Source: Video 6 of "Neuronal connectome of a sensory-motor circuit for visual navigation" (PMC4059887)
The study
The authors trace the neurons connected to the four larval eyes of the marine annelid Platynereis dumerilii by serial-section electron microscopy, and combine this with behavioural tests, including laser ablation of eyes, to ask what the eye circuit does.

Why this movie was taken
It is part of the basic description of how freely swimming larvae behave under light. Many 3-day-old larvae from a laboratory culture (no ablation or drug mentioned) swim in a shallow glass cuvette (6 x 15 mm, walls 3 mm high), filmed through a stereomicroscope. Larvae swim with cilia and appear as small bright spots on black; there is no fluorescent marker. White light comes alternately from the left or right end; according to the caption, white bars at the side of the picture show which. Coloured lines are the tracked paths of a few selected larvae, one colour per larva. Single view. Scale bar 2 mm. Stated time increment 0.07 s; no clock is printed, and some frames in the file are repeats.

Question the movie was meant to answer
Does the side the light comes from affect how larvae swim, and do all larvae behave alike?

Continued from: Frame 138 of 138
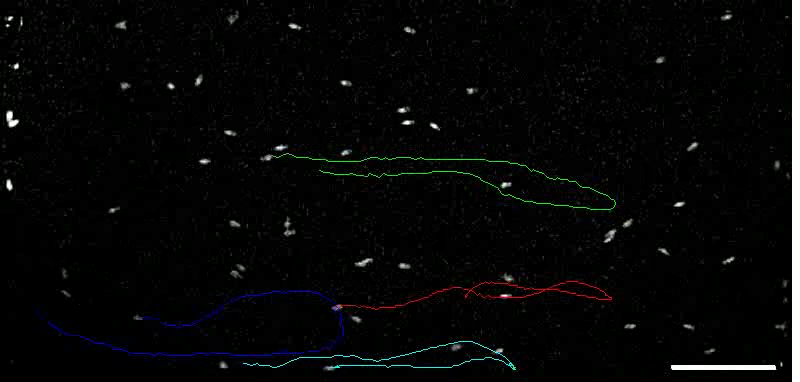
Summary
*Platynereis* larvae swim with cilia and steer by bending the trunk. In other work, the eyes compare light on the two sides of the body and drive longitudinal trunk muscles through brain interneurons (PMC6019069). Times use the stated interval and are approximate. The light shone from the left for the first 3.5 s. Most moving larvae then swam toward it, roughly 25 against 8, and many gathered at the left wall, while the four tracked larvae swam away. At frame 51 the light switched to the right. Wall and mid-water light-seekers turned toward the new source, most within about 0.3 to 0.6 s. The tracked larvae turned away one by one: red after about 0.7 s, green after 0.9 s, blue and cyan after nearly 2 s. They then swam down-light at roughly 1 to 1.4 mm/s, passing light-seekers going the other way. Cyan stopped at the side wall about 5.5 s after the switch. Both headings persisted to the end, some 6 s after the switch, while some larvae barely moved.

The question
The side of the light affects how larvae swim, and larvae do not all behave alike. After the switch the traffic swapped, from roughly 25 larvae moving left and 8 right to about 27 moving right and 10 left. Individuals mostly kept their sign: among larvae that could be followed through the switch and were moving before and after, 11 turned from left to right, staying light-seekers, and six, including all four tracked ones, turned from right to left, staying avoiders. Two kept going left throughout, so the switch does not reset every larva. Opposite headings in neighbouring water (frames 85 to 95) argue against bulk flow. Limits: there is one switch and no dark control, the tracked larvae are selected, and larvae lost or merged during tracking make the proportions rough.

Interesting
1. Light-seekers mostly turned within 0.6 s, while the tracked avoiders took 0.7 to 2 s and differed in geometry: green made a tight hairpin, blue an arc about 1.1 mm wide. Body orientation at the switch, wall contact (cyan), an encounter (blue) or real differences between the signs could explain this. The spread among avoiders is fairly certain; a general delay is not, as few avoiders were followed and some light-seekers were late too. Repeated switches with orientation tracking and muscle calcium imaging would test it.

2. Light-seekers and avoiders swam at broadly similar speeds, so sign probably lies in steering, not ciliary thrust. This fits the caption of another movie of this study, in which lighting the eyes of one side bends the body to the opposite side in negative phototaxis and to the same side in positive phototaxis. Confidence is moderate. Sign lasted through one switch; following the same larvae through many would show whether it is a stable trait, and imaging eye-circuit activity could locate the inversion.

3. Some larvae stood nearly still. One light-seeker halted after overlapping red and stirred again more than a second later, so stopping can be temporary. Three-day-old larvae arrest all their ciliary bands spontaneously (PMC5531833), which could explain this and cyan's stop, but contact with another larva or the wall is also possible. High-speed ciliary imaging of freely swimming larvae would distinguish these.

